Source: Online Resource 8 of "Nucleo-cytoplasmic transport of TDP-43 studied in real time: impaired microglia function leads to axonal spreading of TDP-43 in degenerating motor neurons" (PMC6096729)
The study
The authors use a focused 405 nm (UV) laser to injure single motor neurons in the spinal cord of living zebrafish larvae (3-5 days post-fertilisation). They film the cells by confocal microscopy, following fluorescent markers and tagged human TDP-43, with microglia present or depleted.

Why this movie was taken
The other movies mostly follow the cell body; this one follows the axon of a motor neuron after UV. The label reads "Post-UV; mnx1:Gal4; UAS:H2B-Cer-mKO2-CAAX". The mnx1 promoter drives expression in motor neurons and some interneurons. Yellow is mKO2-CAAX, which marks the cell membrane; the line also carries a nuclear marker (H2B-mCerulean3), but only yellow is labelled in colour. TDP-43 is not shown. Single panel. The printed clock runs from 00:00 to 243:12, read here as minutes:seconds (about 4 h; about 3.5 min per frame if evenly spaced). Scale bar 10 µm. Whether microglia were depleted in this larva is not stated.

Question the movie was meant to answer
What, if anything, happens to the axon of a motor neuron in the hours after UV irradiation?

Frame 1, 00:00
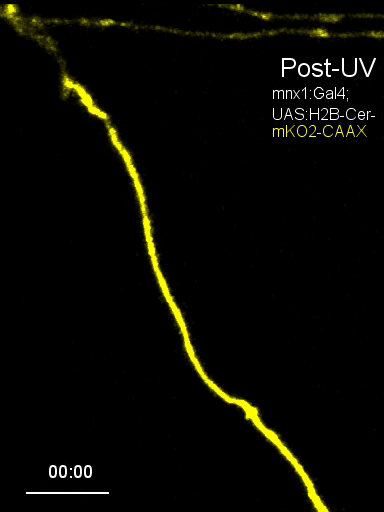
A spinal motor neuron sends its axon out of the cord toward muscle, and this axon now looks alive and structurally whole after the UV hit. mKO2-CAAX is anchored in the inner face of the plasma membrane, so it outlines the axon as one smooth, unbroken process for some 60 µm. The axon probably leaves the cord where the dim proximal stretch meets the bright one; that dimness may only reflect depth. The fainter processes running lengthwise are other mnx1-positive neurites, probably within the cord, and no cell body is clearly in view.

In a healthy axon, microtubules carry membrane, mitochondria and short-lived survival factors such as NMNAT2 out from the soma. In other axons, losing that supply lets SARM1 consume NAD+, and after a quiet delay calcium enters and the cytoskeleton is dismantled, producing beading and then fragmentation. The experiment asks whether a UV-injured motor neuron also loses its axon, and in what order.

No regular beading or clear break is present yet. The single distal swelling could be a varicosity, a small branch stub or early local damage, and the slight narrowing near the proximal end is equally ambiguous. The near-saturated signal could hide subtle changes in calibre.

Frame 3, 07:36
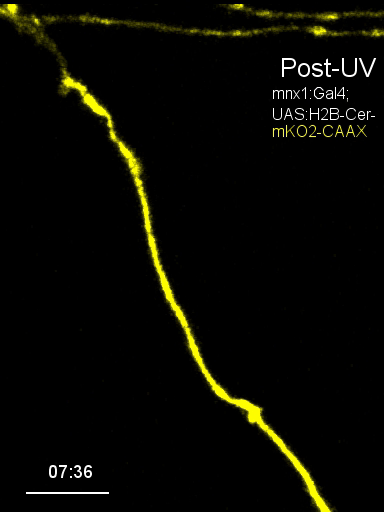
The axon stays continuous through its first eight minutes on film, but its calibre is being remodelled locally. The swelling on the distal axon keeps its place while changing shape, ending as a bulkier, lopsided knob about 2 µm across. That makes passing cargo less likely and favours a fixed varicosity, a branch stub or a local weak point. Elsewhere the widenings come and go: one just beyond the knob has flattened, another has formed at the bend before it, and the proximal stretch has turned rougher, with a small new bulge.

Healthy axons also bulge as mitochondria and endosomes pass, and fast cargo could cross this whole field between frames 3.8 minutes apart, so individual bulges can't be tracked. The proximal roughening could instead be an early loss of cytoskeletal support, but one frame cannot establish that. The membrane has neither broken nor beaded regularly, so the axon has not begun to fragment.

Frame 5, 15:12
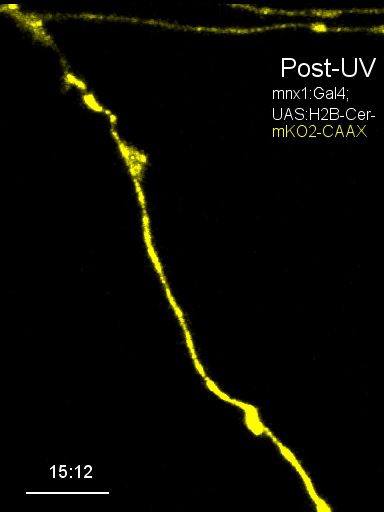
The axon is starting to bead: its membrane is gathering into swellings while the stretches between them thin out. The proximal end leads. By 11:24 it has pinched almost apart between two swellings there, and by 15:12 several swellings hang on thin strands. The small proximal bulge noted earlier has persisted and grown into a mottled expansion about 3 µm across, so early damage now explains that roughening better than passing cargo. The long middle shaft stays fairly even until 11:24, then becomes thin and uneven. The distal knob has also enlarged, to over 3 µm long, with a narrowed axon just beyond it.

Probably the microtubules and cortical cytoskeleton are failing, perhaps through calcium entry, so membrane tension and local swelling reshape the tube. The mottling may be internal vacuoles or folded membrane. Loss of soma-derived NMNAT2 usually takes hours, so a more direct injury signal is plausible, although the delay since UV is unknown. Faint bridges remain, so fragmentation isn't established, and beading can reverse in other axons.

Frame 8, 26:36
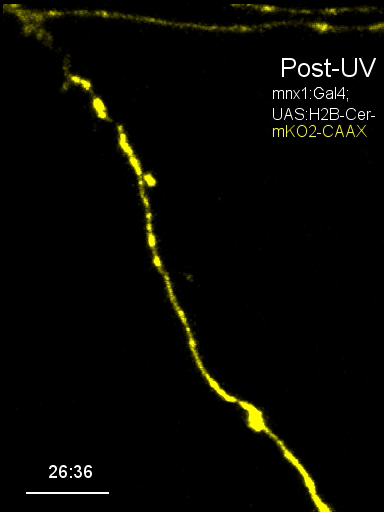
The axon is passing from beading toward fragmentation, and the damage is still worst near the cord. The mottled expansion persists at 19:00, condenses into a compact, looped body by 22:48, and by 26:36 has resolved into a narrow axon segment with a separate-looking bleb, about 1.5 µm across, beside it. The swelling has probably collapsed and shed membrane, although a thin neck could still tether the bleb, and an unlabelled phagocyte could have pulled on it.

Just proximal to this, the axon has thinned over about 1 µm to a barely detectable neck between tapered ends, so it is close to breaking but not shown to be cut. The link to the cord has faded to broken traces. It is largely undetectable at 22:48, when the cord neurites dim too, and returns only in part as they partly recover, so focus still contributes to its loss.

Beading has spread into the upper shaft as short swellings on thin strands, while the distal axon and its knob remain continuous. That gradient fits cytoskeletal failure advancing away from the cord, or simply stronger injury there. Faint specks beside the shaft may be shed membrane.

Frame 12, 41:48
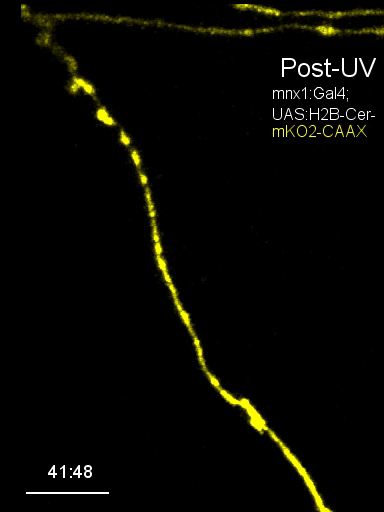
The proximal axon is being divided into smaller pieces, with the pinching spreading stepwise away from the cord. The segment just beyond the thinnest neck is a single, uneven length at 30:24. It starts to narrow near its middle by 34:12, isolates a short bead by 38:00, and by 41:48 is a row of three. Probably, cytoskeletal support keeps failing there, so membrane collects in beads and drains from the necks between them. Those necks still carry faint mKO2-CAAX, and by 41:48 a dim, continuous process again joins the proximal piece to the cord, so complete severing isn't proven.

The bleb did separate. By 30:24 a smaller remnant lies clear of the axon, and it is almost gone by 38:00. A phagocyte may have taken it up, but dispersal or drift out of the plane would look the same.

Farther out, the axon remains continuous, and here the trend reverses. The middle shaft is thinnest at about 26 to 34 minutes, at little more than half its starting width, and is refilling by 41:48. Beading there is therefore partly reversible even as the proximal axon worsens, perhaps because membrane and ion balance are still being restored. The knob only lengthens into a lumpy swelling, so the damage still leads near the cord.

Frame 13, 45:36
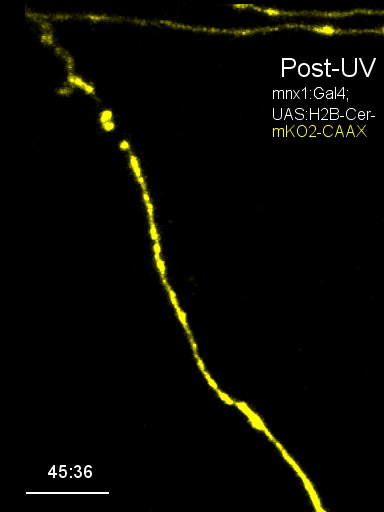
The proximal axon is coming apart into rounded pieces. The elongated bead nearest the cord-side segment has become two touching spheres, each a little over 1 µm across, and the next bead has also rounded up. Between them lies a dark gap of about 2 µm where a faint neck ran at 41:48. Rounding is what membrane does when no cytoskeleton or tension holds it out as a tube, so severing here is now likelier, though a tether too thin to detect isn't excluded. The bead beyond the gap sits almost 1 µm farther from the cord, perhaps recoiling as the neck gave way.

The cord-side segment has extended a dim side process, perhaps another bleb or membrane being pulled off by an unlabelled phagocyte.

The upper and middle shaft stays joined and keeps refilling, so its beads are shallower than at 41:48 even though the axon beside it is breaking. Near the knob the opposite happens: the bend has narrowed into short swellings, while the knob itself is slimmer and smoother. The axon beyond remains continuous, so proximal damage still leads.

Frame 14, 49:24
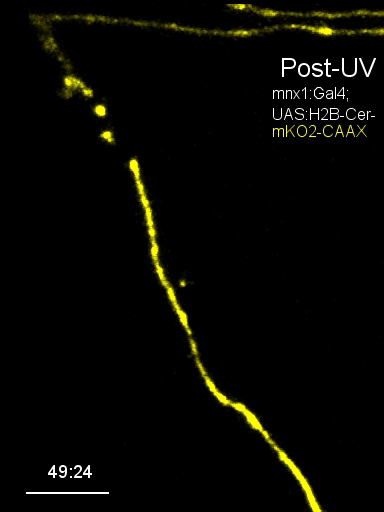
The axon now appears severed near the cord, with its proximal piece reduced to loose fragments. More than 2 µm without detectable mKO2-CAAX separates these fragments from the surviving shaft, whose near end has rounded into a small bulb, probably resealed membrane. The three beads have become two isolated bodies: one smooth sphere and one irregular body with a small satellite. Either the touching pair separated and the next bead merged into the shaft, or the pair fused and that bead moved cordward. Both imply the pieces are no longer held in line, whether shifted by membrane recoil or an unlabelled phagocyte. The cord-side segment has turned dimmer and granular, and its side process has become a diffuse patch.

The shaft has not fragmented further. Its upper and middle parts are back to nearly their starting width. That refilling began some 10 to 15 minutes before this gap opened, so release of tension at the cut cannot have started it, though it may have helped. By contrast, the axon around the bend and just beyond the slimmer distal knob is at its thinnest so far, although still joined. A small spot beside the mid-shaft may be shed membrane. Cut off from its soma, the distal axon could still degenerate after a delay.

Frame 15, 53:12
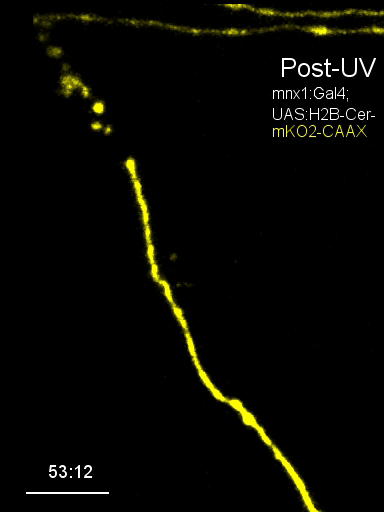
The severed proximal axon is breaking into still smaller pieces, and the cord-side stump is now fragmenting too. The irregular body and its satellite have become two small bodies over 1 µm apart, both nearer the smooth sphere, which persists. The dim process to the cord, continuous at 49:24, has been reduced to separate faint patches, and the stump beyond it is more diffuse. This debris is probably vesiculating membrane. An unlabelled phagocyte could be gathering it, but passive drift is not excluded.

The surviving shaft keeps its bulbous end and does not visibly retract, so the gap has widened mainly because the fragments moved cordward, which supports severing. A new kink has appeared mid-shaft; lost tension may have let the axon buckle, or a neighbouring cell may have pushed it. The spot beside it has dimmed, with another faint one about 3 µm cordward. The axon around the bend and beyond the knob has refilled within this one interval, so its thinning was transient and the cut-off shaft is recovering calibre along its whole visible length. The knob now shows two swellings, which may be part of the same redistribution rather than new damage.

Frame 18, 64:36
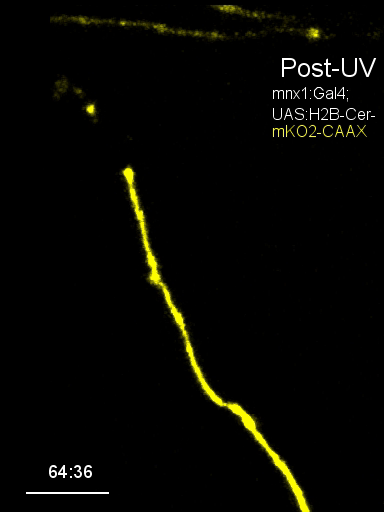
The debris of the proximal axon is being cleared or is breaking down, while the cut-off shaft survives. The two small bodies beside the smooth sphere are one by 57:00, through fusion or loss, and only a trace by 64:36. The sphere shrinks but stays bright, and the granular stump fades to ghostly patches. Focus drift and a shifting field edge contribute, since the cord neurites dim too and the cord junction may now lie outside the field. Uneven loss among neighbouring pieces suggests real removal, probably by dispersal or by an unlabelled phagocyte.

The shaft stays continuous, and its bulbous end has pulled back by at most about 1 µm relative to the mid-shaft kink, mostly by 57:00. The kink has thickened into a lopsided swelling, probably a new site of membrane accumulation. The knob's two swellings have rejoined into one, which fits membrane shifting within a living tube better than damage. This relative stability suggests that shaft degeneration, if it comes, will follow proximal loss after a delay.

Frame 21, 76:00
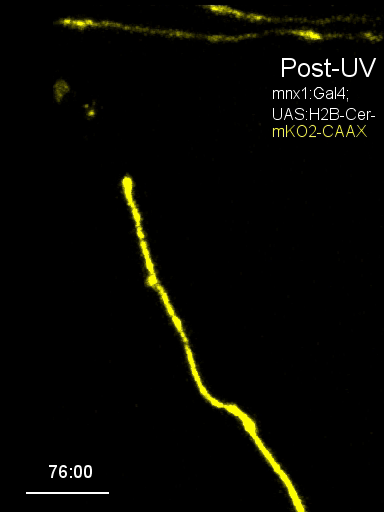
The severed proximal axon keeps disappearing, while the cut-off shaft remains intact. The smooth sphere, the brightest piece of debris, dims steadily through 72:12 and is reduced to two small specks by 76:00. The cord neurites brighten over the same period, so a general focus change is unlikely to explain the loss. The sphere has probably broken up or been taken up by an unlabelled phagocyte, where acidity and proteolysis could weaken mKO2.

The stump recovers some signal and gathers into a dim, rounded body about 2 µm across, so part of its earlier fading was focus. It may be collapsed membrane or engulfed debris, and the edge of the imaged field may clip it.

The shaft's end stays bulbous and shortens by only about 0.5 µm relative to the kink, where the swelling now forms a small side knob. Shallow beads are clearer between the two, but the narrowings near the bend come and go, and the distal knob is stable. The shaft therefore shows mild remodelling, not fragmentation.

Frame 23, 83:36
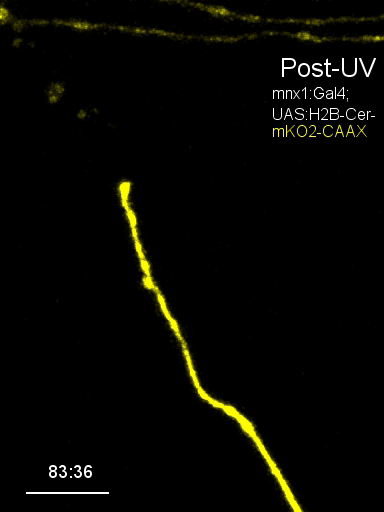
The cut-off shaft is holding its length while its calibre is modestly reshaped, and little debris remains of the axon's proximal part. The resealed end widens into a wedge-shaped club with a narrower neck behind it, yet shortens by no more than about 0.3 µm relative to the kink. By 83:36 the beads between end and kink are more distinct, and the axon just beyond the kink's side knob is thinner. Membrane is probably still pooling where cytoskeletal support is weakest, but similar narrowings have reversed here before. The distal knob flattens into a spindle, and no new break appears.

The sphere's specks fade further, leaving one dim dot and a trace. The rounded stump body persists with a mottled interior, consistent with vesiculated membrane or engulfed debris.

The cord junction, cropped out earlier, is back in view. It shows only faint patches below the neurite and no continuous process, so the lost link was not just a field-edge effect.

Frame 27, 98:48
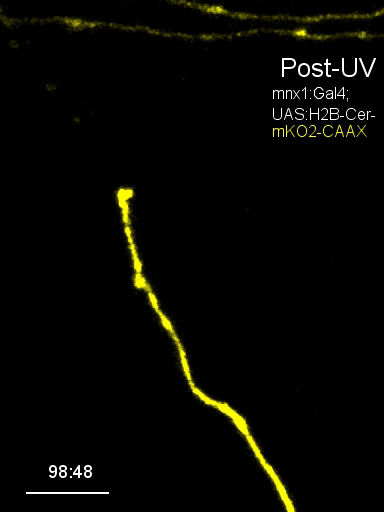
The cut-off axon is pulling its resealed end back and becoming more beaded, but it remains in one piece. The end's club bends into a hook by 91:12 and becomes a two-lobed cap by 98:48. Its distance to the kink falls by about 1 µm, mostly after 91:12, while the remaining debris keeps its place relative to the cord. This fits slack membrane folding as the end retracts, although the bending itself accounts for some of the shortening.

From 95:00, the stretch between kink and bend forms clearer beads on thinner necks, with dim narrow points just beyond the kink and at the bend. A narrowing at 87:24 recovered, but these persist across two frames. Cytoskeletal support is probably weakening along the shaft, spreading distally. The distal knob changes only modestly.

The stump body fades to a trace, probably cleared or dispersed, though slightly dimmer cord neurites implicate focus too. A side process on a cord neurite appears at 87:24, shortens by 91:12 and is then lost. It may be a transient protrusion or a focus effect, and does not establish regrowth.

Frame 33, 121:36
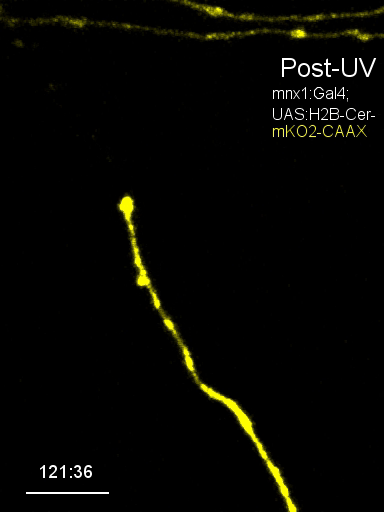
The beading of the cut-off axon has become established, and it is advancing distally ahead of any new break. Between kink and bend, the narrowings seen at 98:48 deepen. One rounded bead stands out by 110:12, and from 114:00 three beads sit on long, dim necks that persist through 121:36, with a further thin point just before the bend. Unlike earlier narrowings, these have not recovered, so microtubule and cortical support is probably failing here, letting membrane drain into the beads. The necks still carry mKO2-CAAX, so the axon remains joined.

The resealed end shortens by roughly another 1 µm relative to the kink, mostly between 106:24 and 110:12, as its two lobes merge into one round bulb; retraction and folding both probably contribute.

Beyond the bend the axon stays thick and its spindle-shaped knob is stable, with only slight unevenness farther out. That preserves the proximal-to-distal gradient. The last debris has faded to traces while the cord neurites remain clear, suggesting near-complete clearance or dispersal.

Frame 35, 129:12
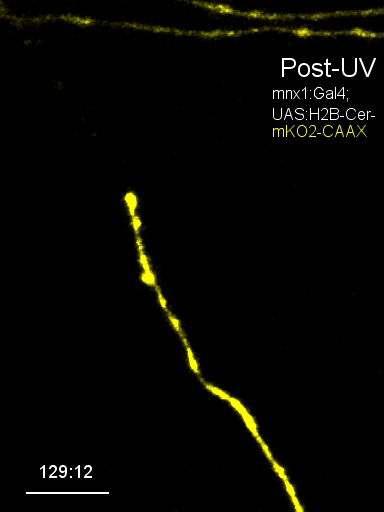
The cut-off axon has stopped shortening for now, and its calibre is shifting just behind the resealed end. A small bead appears behind the terminal bulb by 125:24 and is about 1 µm wide by 129:12, while the bulb itself becomes narrower. The distance from end to kink stays near 9.5 µm, so membrane is probably redistributing from the bulb into the adjacent shaft. That may mean local support is weakening, but one bead in two frames could also be transient, as several earlier swellings were, and a bead forming from the neck's own membrane would look similar.

Beyond the kink, the three beads keep their places, as fixed swellings rather than moving cargo would. The first two become slimmer, while the one before the bend stays prominent. The necks just past the kink and at the bend are thin and dim at 129:12, making them likely sites of future breakage, but both still carry mKO2-CAAX.

The axon beyond the bend and its knob barely change, so advanced beading has not yet spread there.

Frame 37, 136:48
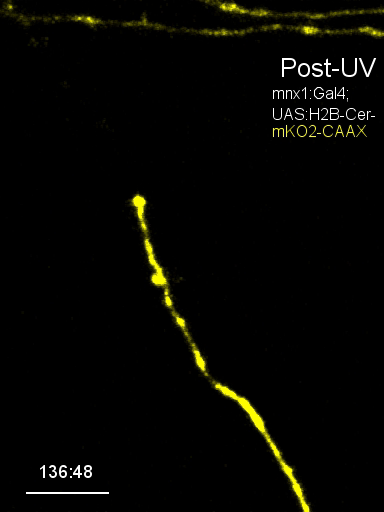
The cut-off axon remains in one piece, and its end is fluctuating rather than retracting steadily. The end moves toward the kink by about 0.6 µm at 133:00 but is back near 9.6 µm by 136:48. Over the same step, the small bead behind the terminal bulb disappears, leaving a round bulb on a tapering neck, so that bead was a transient shift of membrane. Membrane there is probably still fluid enough to flow back into the bulb.

Beyond the kink, the three beads persist. The neck at the bend partly refills at 133:00 and is thin again by 136:48, while the axon just past the kink becomes narrow and patchy. Both spots still carry mKO2-CAAX, suggesting weakened support but not a break. The kink's swelling now projects more clearly as a side knob, and faint specks appear on its opposite side, perhaps shed membrane, though they are close to noise.

The axon beyond the bend is stable, so the proximal-to-distal gradient holds.

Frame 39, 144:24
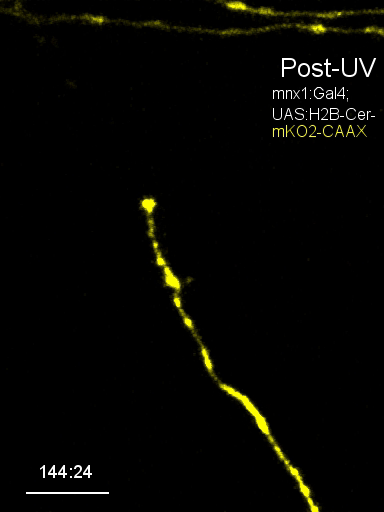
The cut-off axon is now losing calibre in its proximal-most stretch, between the resealed end and the kink, which had recovered at 136:48. By 140:36 this stretch narrows into small beads. By 144:24 a dim, patchy neck over 2 µm long lies behind the terminal bulb, and a distinct bead has formed just before the kink. The end stays about 9.5 µm from the kink, so membrane is probably draining into neighbouring swellings rather than the end retracting. mKO2-CAAX still bridges the neck, and such thinning has reversed here before.

The kink's side knob is drawn into an elongated swelling in line with the axon. The faint specks opposite it persist and form a clearer patch about 2 µm away, so they were not just noise. They may be shed membrane or a thin side process. Other specks beside the thinning stretch at 140:36 are mostly gone by 144:24.

The three beads beyond the kink and the neck at the bend persist. Past the distal knob, the axon looks slightly more uneven, a possible but still unproven early spread of beading.

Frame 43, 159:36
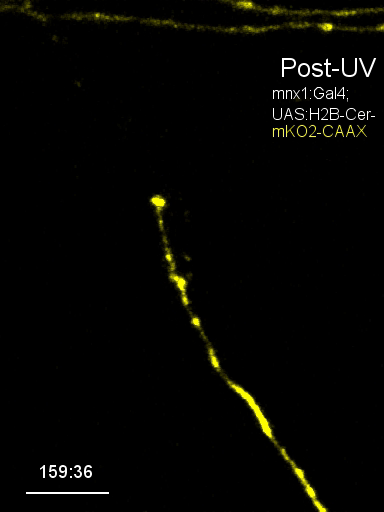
The cut-off axon is losing membrane from its proximal part without shortening. The stretch behind the terminal bulb briefly refills near the kink at 148:12, then thins over most of its length by 159:36, leaving one small bead. The kink's elongated swelling has shrunk to a compact lobed body, while the distance from the end to the second bead beyond the kink stays near 15 µm. Membrane is probably being redistributed or shed, though dim mKO2-CAAX still bridges every neck.

Faint patches beside this stretch lie at different positions from frame to frame, up to about 2.5 µm from the axon, with a small projection pointing toward one at 152:00. Their mobility favours shed membrane over the thin side process I considered. An unlabelled phagocyte could be carrying it, but no such cell is visible.

The beads before the bend persist. Beyond it, the spindle-shaped knob has slimmed, and a narrow stretch now precedes distinct swellings farther out, strengthening the case that beading is spreading distally.

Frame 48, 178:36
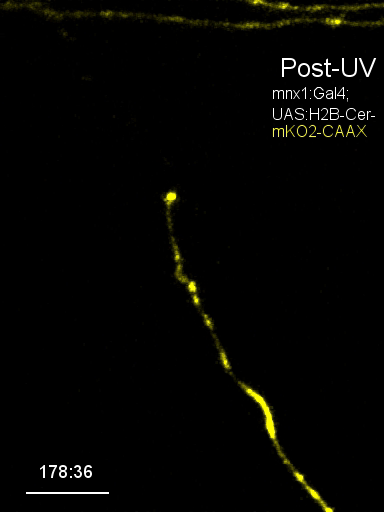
The cut-off axon is still in one piece, but its proximal half keeps losing membrane. The lobed swelling at the kink breaks up between 167:12 and 171:00, leaving a thin sideways step with small beads, and the beads beyond it are dimmer by 178:36 while the cord neurites hold their signal. With the terminal bulb also smaller, membrane is probably being shed or internalised and degraded rather than merely shuffled between beads, although focus could contribute. The patches beside the shaft are gone by 167:12, through dispersal or uptake.

The end does not retract: its distance to the first clear bead past the kink rises from about 15 to 16 µm, probably as the swelling unfolds or the tissue stretches.

The neck at the bend is now very faint, making it the likeliest next break. Beyond it, the thick segment stays bright but bows more sharply from 171:00, suggesting slack or tissue movement, not fragmentation. The swellings farther out persist without clear worsening.

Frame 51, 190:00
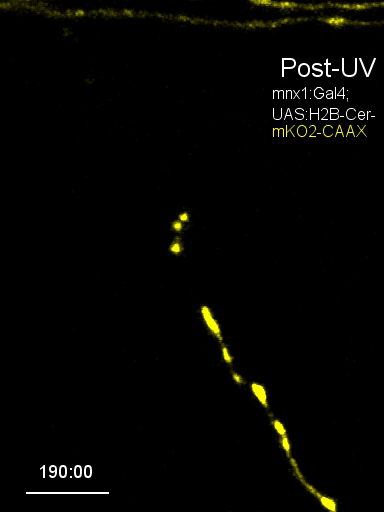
The cut-off axon has abruptly entered fragmentation after hours of slow beading. It is little changed at 182:24, but at 186:12 it first refills: the thin stretches behind the end, before the bend and beyond the thick segment all fill out, and the axon's total signal rises by about a fifth while the cord neurites do not brighten. That suggests swelling or an inflow of membrane just before collapse, although a local focus change is not excluded. In the same frame a gap of about 1 µm opens near the former kink, and the thick segment beyond the bend, some 18 µm away, pinches into two lobes that are still joined. By 190:00 that pinch is almost empty, the proximal stretch has collapsed into three rounded bodies, and about 7 µm without detectable mKO2-CAAX separates them from the remaining shaft. The first beads beyond the kink have gathered into one elongated body, and the rest are bright beads on faint or undetectable necks.

Two distant sites failing almost together suggest a shared late trigger, probably calcium entry and protease attack on the cytoskeleton, more than a steadily advancing front. In other cut zebrafish axons fragmentation can also be nearly synchronous after a quiet lag of about 3 h (PMC3780720); here it comes about 2.3 h after apparent severing.

The terminal pieces lie about 2 µm farther from the cord, perhaps through recoil or pulling by an unlabelled phagocyte. The bend's neck, the thinnest point before, refilled at 186:12 while the kink gave way, and is now nearly gone.

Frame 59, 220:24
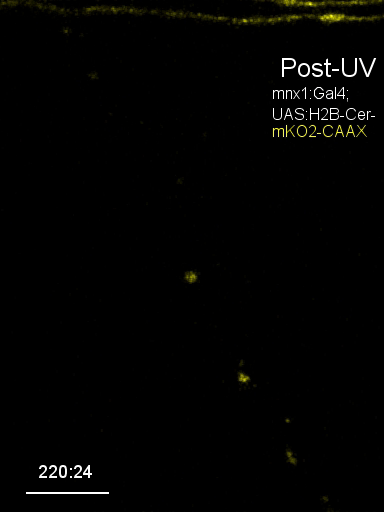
The cut-off axon has finished fragmenting, and its pieces are now being cleared. By 193:48 the thin distal stretch has broken and the three proximal bodies have dimmed sharply. By 201:24 isolated bodies remain across the visible shaft, so this final breakup takes minutes after hours of beading.

The large body formed from the beads between kink and bend rounds up and shifts about 5.5 µm toward the cord between 193:48 and 201:24 with nearly constant signal, while the far half of the thick segment moves less than 1 µm. Tissue drift alone cannot explain that. Recoil or an unlabelled phagocyte pulling it is plausible; it creeps almost 3 µm more by 212:48, largely sideways, and then stops. The thick segment's near half does not travel with it: it loses more than half its signal by 197:36 and is hardly detectable by 205:12.

Loss then comes in steps. The thick segment's far half turns ragged but is still bright at 209:00, and is reduced to a faint trace one frame later. The other bodies fade to mottled remnants by 220:24. Cord neurites hold their mKO2-CAAX signal, arguing against bleaching or general defocus. Engulfment with acidification and proteolysis probably explains the loss, since a piece can vanish whole within minutes, but membrane disintegration or removal from the plane could look similar. Faint traces near the former cord exit persist.

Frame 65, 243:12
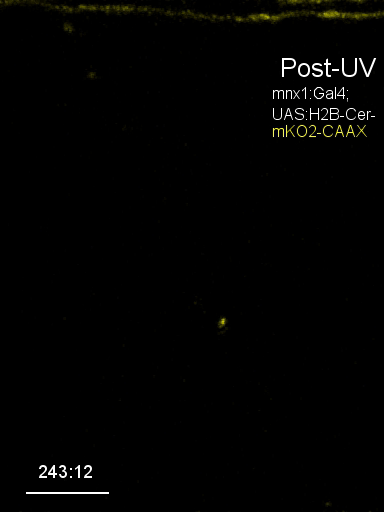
The degenerated axon is now almost completely cleared: by 243:12 one small compact remnant, a faint terminal speck and persistent traces near the former cord exit are left. Clearance is uneven. The brightest remaining body, near the former bend, is still clear at 224:12, nearly gone by 228:00 and undetectable by 231:48, while its cordward neighbour persists. Such a sudden loss suggests a phagocyte carried it out of the plane or broke it up, though dispersal remains possible.

The neighbour, if it is one body throughout, dims at 224:12, brightens again, and wanders about 7 µm away from the cord, briefly backing up after 231:48, while the cord-exit traces stay put. This is the opposite direction to the shift of the same body before 212:48, so recoil explains little of this late movement; active transport by an unlabelled phagocyte is likelier.

Overall, the axon beaded, severed near the cord, then fragmented distally after a lag. Cord neurites kept most of their mKO2-CAAX signal, so the loss was selective, but without a visible soma the movie cannot time it against cell-body death.

